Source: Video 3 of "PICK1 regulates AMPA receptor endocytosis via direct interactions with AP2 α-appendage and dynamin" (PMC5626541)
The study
The authors ask whether PICK1, a PDZ and BAR domain protein that binds the AMPA receptor subunit GluA2, takes part in clathrin-mediated endocytosis. They use protein binding assays, cultured rat neurons and mouse fibroblasts.

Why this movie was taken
It is one of three movies of live mouse embryonic fibroblasts lacking all three dynamins (triple knockout, induced with 4-hydroxytamoxifen). Without dynamin, clathrin-coated vesicles cannot pinch off, so coated pits persist with long necks. The cell expresses GFP-DDAA-PICK1 (green), in which two aspartates (D189 and D356), in sequences resembling motifs that bind the clathrin adapter AP2, are changed to alanine, and clathrin light chain-mRFP (red, labelled RFP-CLC), which marks clathrin. The companion movies show normal PICK1 with endophilin-A2 or with clathrin. Live confocal imaging (spinning-disk setup in the methods). Boxes a and b in the whole-cell view are shown again at the right. 65 frames; frame interval, duration and scale are not given for the movie file.

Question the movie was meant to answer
Where is the mutant PICK1 in the cell, and how does its distribution compare with that of clathrin over time?

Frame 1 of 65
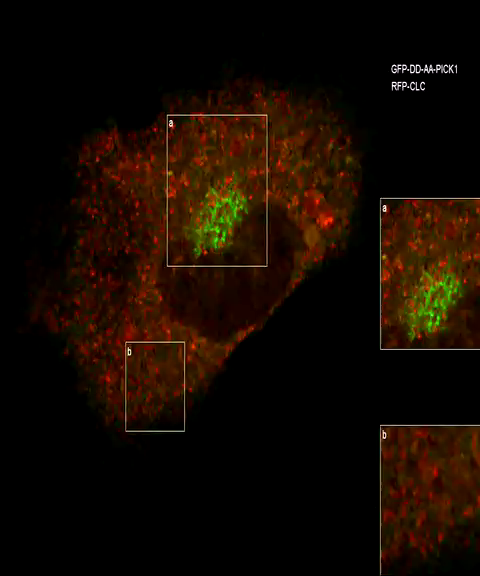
This fibroblast has lost all three dynamins, the GTPases that cut clathrin-coated vesicles from the plasma membrane. Normally AP2 gathers cargo and clathrin at the membrane, the coat bends it into a pit, BAR proteins bind the curved neck, and dynamin severs it. Without dynamin, pits stall on long necks, so proteins that act at this late stage should have more time to build up there. PICK1 could be one of them: its BAR domain can bind curved membrane, and its two aspartate motifs resemble AP2-binding sequences. With both aspartates changed to alanine, the movie asks whether PICK1 still gathers where clathrin does.

In this first frame the mutant PICK1 is concentrated in one compact, branching network against the nucleus, with only a faint haze through the rest of the cytoplasm. The position and shape suggest the Golgi region, where PICK1 has been reported in other cells, but no Golgi marker is present. Clathrin light chain instead forms puncta throughout the cell, probably a mix of stalled pits and coats on internal membranes. Clathrin puncta lie among the PICK1 strands, yet most look separate from them, and the peripheral puncta in box b have no clear PICK1 counterparts. Whether the mutant visits them briefly needs later frames.

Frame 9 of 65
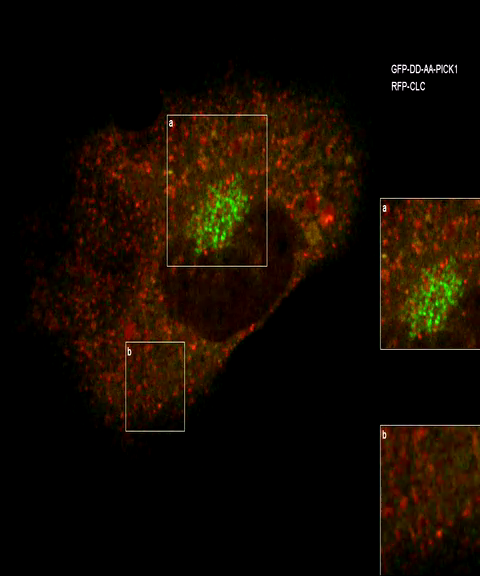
The mutant PICK1 stays on the same juxtanuclear membranes, with no visible shift toward the clathrin puncta. Its cluster keeps its place and outline against the nucleus, so the protein is either held there or exchanging with the cytosolic pool at a steady level; constant brightness cannot tell these apart. The cluster now looks like packed puncta and short tubules, so the "branching network" of my first note was probably too continuous, as the first frame is more smeared by compression.

The clearest event is in box b. One clathrin punctum at the cell edge about doubles in brightness by frames 7 to 8, and a small PICK1 spot rises and peaks with it in the same place. Clathrin is probably being added to a pit, or a coated carrier is coming into focus, and a little mutant PICK1 seems to arrive with it; spillover of the clathrin label remains possible. Most other puncta have no PICK1 spot that stands out.

Some clathrin puncta border or sit among the juxtanuclear PICK1 elements, as coats on nearby trans-Golgi or endosomal membranes might. One small spot at the edge of box a carries both signals throughout, though it could be an endosome or autofluorescence. So far the mutant's recruitment to coated pits looks weak rather than absent.

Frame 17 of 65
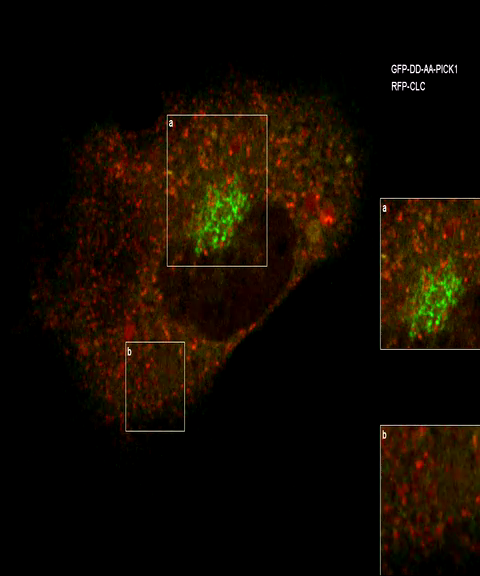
The mutant PICK1 remains on the juxtanuclear membranes, and none of it visibly leaves to join clathrin. The compartment keeps its outline, and the pattern of its elements is still nearly that of frame 9, so the more joined look of its strands is not yet evidence of remodelling.

Clathrin is less constant. In box b, the bright punctum at the cell edge loses most of its clathrin by frame 17, and the small PICK1 spot fades with it, while a different punctum brightens farther from the edge without a PICK1 spot that stands out. Clathrin label in the whole cell falls by less than a tenth over this interval, probably through bleaching, so the loss at the edge punctum is a local event. Pits stalled by dynamin loss should persist, so this one may have lost its coat, moved away or left the focal plane.

About seven in ten of the brighter clathrin puncta still hold their places, however, as do the larger clathrin-bright bodies beside the nucleus, the small dual-signal spot at the edge of box a and another near the far cell margin. The stationary overlap in those spots fits endosomes, lysosomes or autofluorescence as well as recruitment to pits.

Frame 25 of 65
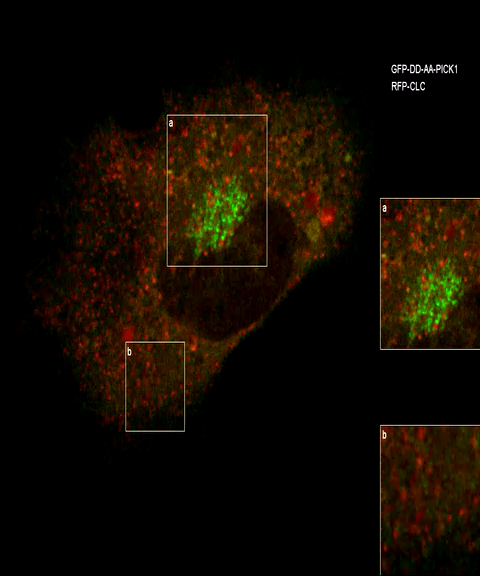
The mutant PICK1 still occupies the same juxtanuclear compartment, and no PICK1 carrier visibly leaves it and no bright PICK1 puncta build up at peripheral clathrin. The compartment's elements look granular again, but their overall pattern remains close to that of frame 9, so the membranes holding PICK1 are rearranging little, if at all.

Several clathrin puncta stay nestled among the PICK1 membranes and at their nuclear end, in much the same places throughout the interval. They remain separate spots rather than spreading along the PICK1 elements, as expected if clathrin coats small patches of trans-Golgi or endosomal membrane beside a compartment that holds PICK1, though confocal resolution cannot exclude contact.

Clathrin label has now dimmed by about a fifth since the start, in all regions of the cell including box b and the bodies beside the nucleus, while PICK1 signal in the cytoplasm has not. A uniform loss in one label points to bleaching rather than coats coming off, so much of the dimming of box b's brightest punctum says little about pit turnover. The rare dual-signal spots, including a larger, faint body beside the nucleus, persist in place, more like endosomes, lysosomes or autofluorescence than newly recruiting pits.

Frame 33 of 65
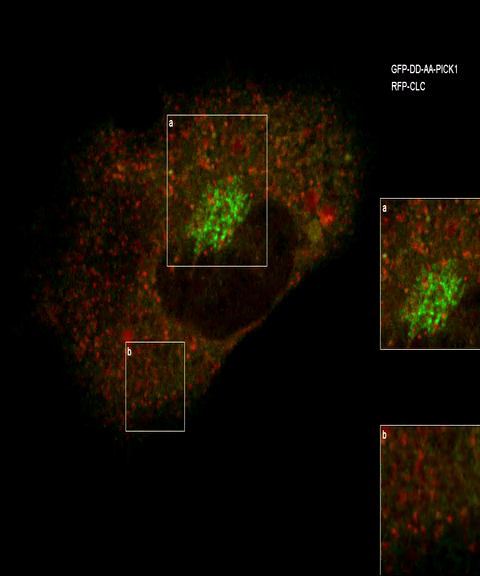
The mutant PICK1 has not visibly redistributed: it stays on the same juxtanuclear membranes, with clathrin puncta still lodged among its strands and along its border. Inside an unchanged outline, the fine pattern of strands has begun to depart from that of the early frames, which may be slow membrane rearrangement.

A faint diffuse PICK1 signal also persists through the cytoplasm, including box b. It holds steady while the clathrin label keeps fading, so it is not simply spillover from clathrin. If this is mostly soluble protein rather than background, mutant PICK1 is within reach of peripheral coats, so confinement to the compartment alone would not explain why so little gathers there.

About six in ten of the brighter clathrin puncta in box b keep their places through the interval, as pits that cannot pinch off would, though clathrin alone cannot prove they are at the plasma membrane. Single puncta rarely show a distinct PICK1 partner. Averaged over many clathrin puncta in the cell, however, PICK1 is slightly raised, by about a fifth as much as clathrin is on the display scale. Weak residual recruitment would do this, but so would some spillover of the clathrin label.

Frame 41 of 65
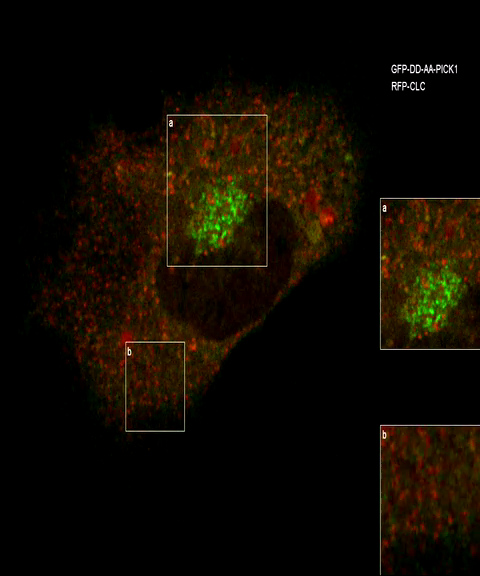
The mutant PICK1 remains bound to the same juxtanuclear compartment, with no carrier visibly leaving and no build-up at peripheral clathrin. Within the compartment, bright elements that were separate at frame 33 are becoming linked by a short strand by frame 41. The membranes that hold PICK1 are therefore probably rearranging slowly while the total amount bound stays steady, as tubules joining or sliding together in a Golgi-like structure would do.

At the compartment's end farthest from the nucleus, a clathrin punctum present since the start keeps its place against the PICK1 membranes and appears rounder and slightly brighter. It is probably a coat on adjacent trans-Golgi or endosomal membrane that gained a little clathrin or came into better focus; PICK1 does not concentrate around it, so it shows proximity rather than recruitment.

In box b, about seven in ten of the brighter clathrin puncta are still where they were at frame 33, which supports a subset that persists over short intervals, as stalled pits would. Few show a distinct PICK1 partner. The dual-signal body beside the nucleus has not moved, again more like an endosome, lysosome or autofluorescence than a newly recruiting pit.

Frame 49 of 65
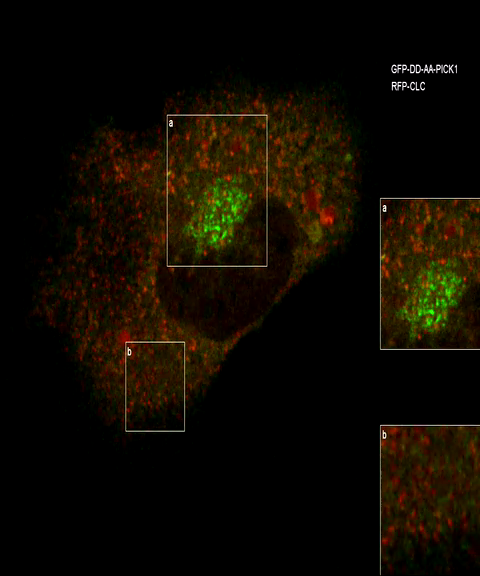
The mutant PICK1 stays on the juxtanuclear membranes, with no sustained loss, no outgoing carrier and no bright build-up at peripheral clathrin, but the membranes themselves continue to rearrange. The short linking strand becomes a clear bar that lasts from frame to frame, and the lobe on one side of the compartment extends a little farther. Neighbouring frames agree closely, so this is probably gradual remodelling rather than a flicker in sharpness.

The clathrin punctum at the compartment's end farthest from the nucleus also keeps its place but still draws no PICK1 around it. That persistence suggests a coat-bearing membrane held beside the compartment, probably trans-Golgi or endosomal, rather than a carrier passing through.

In box b, about seven in ten of the brighter clathrin puncta lie in nearly the same positions at the start and end of the interval. They could be stalled pits. If so, the mutant has had a lasting target within reach of its faint cytoplasmic pool, yet it gathers there only slightly, if at all.

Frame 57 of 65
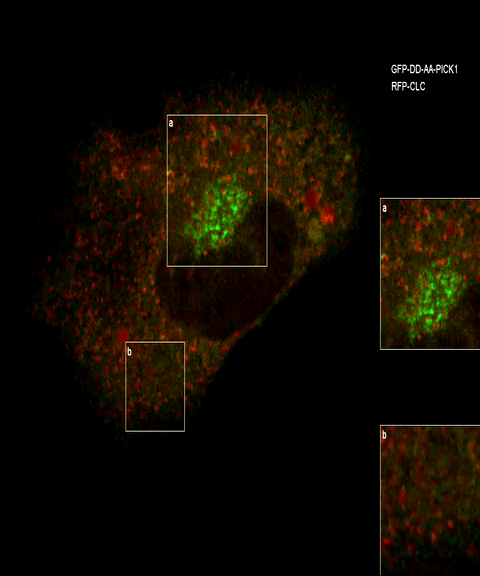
The mutant PICK1 is still held on the juxtanuclear membranes, with no visible loss to the cytoplasm, no outgoing carrier and no bright new spots at peripheral clathrin. The bar of PICK1-bearing membrane persists, and the side lobe forms a small loop around a dark centre by frames 54 to 56. Bound PICK1 therefore keeps a steady level on membranes that change shape slowly.

Clathrin puncta stay lodged around these membranes. One at the compartment's nuclear end and one on the side facing the nucleus have kept their places since the early frames, and apart from the bleaching of the whole cell they show no lasting loss of clathrin. Coats on trans-Golgi or endosomal membranes held beside the compartment would behave this way; PICK1 does not spread toward them.

In box b, about half of the brighter clathrin puncta near the cell edge remain where they were and the rest move or fade, so stalled pits can account for only part of them. Few have a distinct PICK1 partner. Most of the large clathrin-bright bodies in the cell also show no PICK1 enrichment, so abundant clathrin label alone does not draw in the mutant; these could be endosomes or overexpression aggregates rather than pits.

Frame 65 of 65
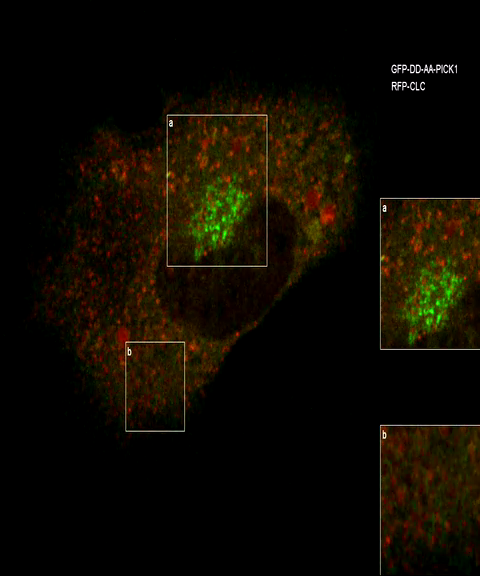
The mutant PICK1 ends the movie where it began, on the juxtanuclear, probably Golgi-region, membranes. The side lobe looks thinner in the last frames, but no carrier leaves it, so slight focus drift or small membrane movement is likelier than release. Clathrin puncta still border the compartment without drawing PICK1 out.

In box b the clathrin puncta are dim but most are still in place since frame 57. Over the whole movie very few box b puncta, and only about three in ten across the cell, lie where one lay at the start. The coats hold position for short periods but are gradually lost or moved, so they are not simply permanent stalled pits.

Over the movie, clathrin label fades by about a third throughout the cell, as bleaching would, while PICK1 on the compartment and in the cytoplasm stays nearly constant. Mutant PICK1 is only slightly raised at clathrin puncta, by about a fifth as much as clathrin. In the companion cell, normal PICK1 forms puncta that coincide with clathrin, with an excess more than four-fifths that of clathrin and no dominant juxtanuclear network. The contrast fits the aspartates recruiting PICK1 to coats, and mutating them is reported to disrupt AP2 binding (PMC6193100). A single cell of each kind cannot exclude a folding defect or differences in focus and expression.

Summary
In fibroblasts without dynamin, clathrin-coated pits form but cannot pinch off, so proteins that act at the neck have longer to accumulate. Normal PICK1 might join through its AP2-binding aspartate motifs and curvature-binding BAR domain; here both aspartates are alanine.

At frame 1, mutant PICK1 lies mainly on a compact juxtanuclear compartment, probably in the Golgi region, above a faint cytoplasmic haze. Clathrin forms puncta throughout the cell, probably a mix of stalled pits and internal coats. Around frames 7 to 8 one clathrin punctum at the cell edge in box b brightens with a small PICK1 spot, and both fade by frame 17. The compartment keeps its place and its amount of PICK1, but from about frame 33 its inner pattern slowly changes, and a short bar of PICK1-bearing membrane forms by frames 41 to 49 and lasts to the end. Clathrin puncta border it without drawing PICK1 out. Clathrin label fades by about a third everywhere, as bleaching would, while PICK1 does not. About three-quarters of clathrin puncta keep their places over eight frames, but only about three in ten over the movie, so few can be called permanent stalled pits. Frame numbers are the only times available, so rates cannot be given.

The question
Mutant PICK1 stays mainly on juxtanuclear membranes, whereas clathrin is spread throughout the cell, from frame 1 to frame 65. The separation is strong but not complete: PICK1 is slightly raised at clathrin puncta, on average by about a fifth as much as clathrin on the display scale, which could be weak recruitment or some spillover between labels. In the companion movie normal PICK1 coincides with clathrin puncta, with an excess more than four-fifths that of clathrin and no dominant juxtanuclear network. Together the movies support loss of recruitment in the mutant, and mutating these aspartates is reported to disrupt AP2 binding (PMC6193100). One cell of each kind, possibly at different focus and expression, cannot prove that the aspartates cause the difference, that peripheral puncta are surface pits, or that brief visits never occur. Those points need more matched cells, an AP2 or plasma-membrane marker, single-label controls and folding controls.

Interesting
1. The mutant keeps a strong juxtanuclear pool while the membranes under it slowly rearrange, so it can probably still bind membranes without these aspartates. PICK1 is known beside the trans-Golgi network in endocrine cells (PMC3635866), so losing AP2 binding may leave a Golgi pool unbalanced. Aggregation remains possible, though gradual rearrangement argues against one rigid clump. Moderately sure; test with Golgi and endosome markers, photobleaching recovery, and a BAR- or PDZ-domain mutant.

2. Large clathrin-bright bodies persist in the cell, and one near box b drifts slightly from frame 17 to frame 57 without gaining PICK1. They could be endosomes with clathrin coats, enlarged by dynamin loss, or light-chain aggregates. Sure that they persist, unsure what they are; test with EEA1 or LAMP1, endogenous clathrin staining, and uninduced cells.

3. The edge punctum that brightens with PICK1 around frames 7 to 8 and then fades may be a brief visit of the mutant to a coat, through its BAR or PDZ domain rather than AP2. Low confidence, as it is a single case and spillover is possible; test by imaging singly labelled cells and following many puncta at a known frame rate. The stationary dual-signal spots, a faint body beside the nucleus and a spot near the far margin, are more likely lysosomes or autofluorescence.

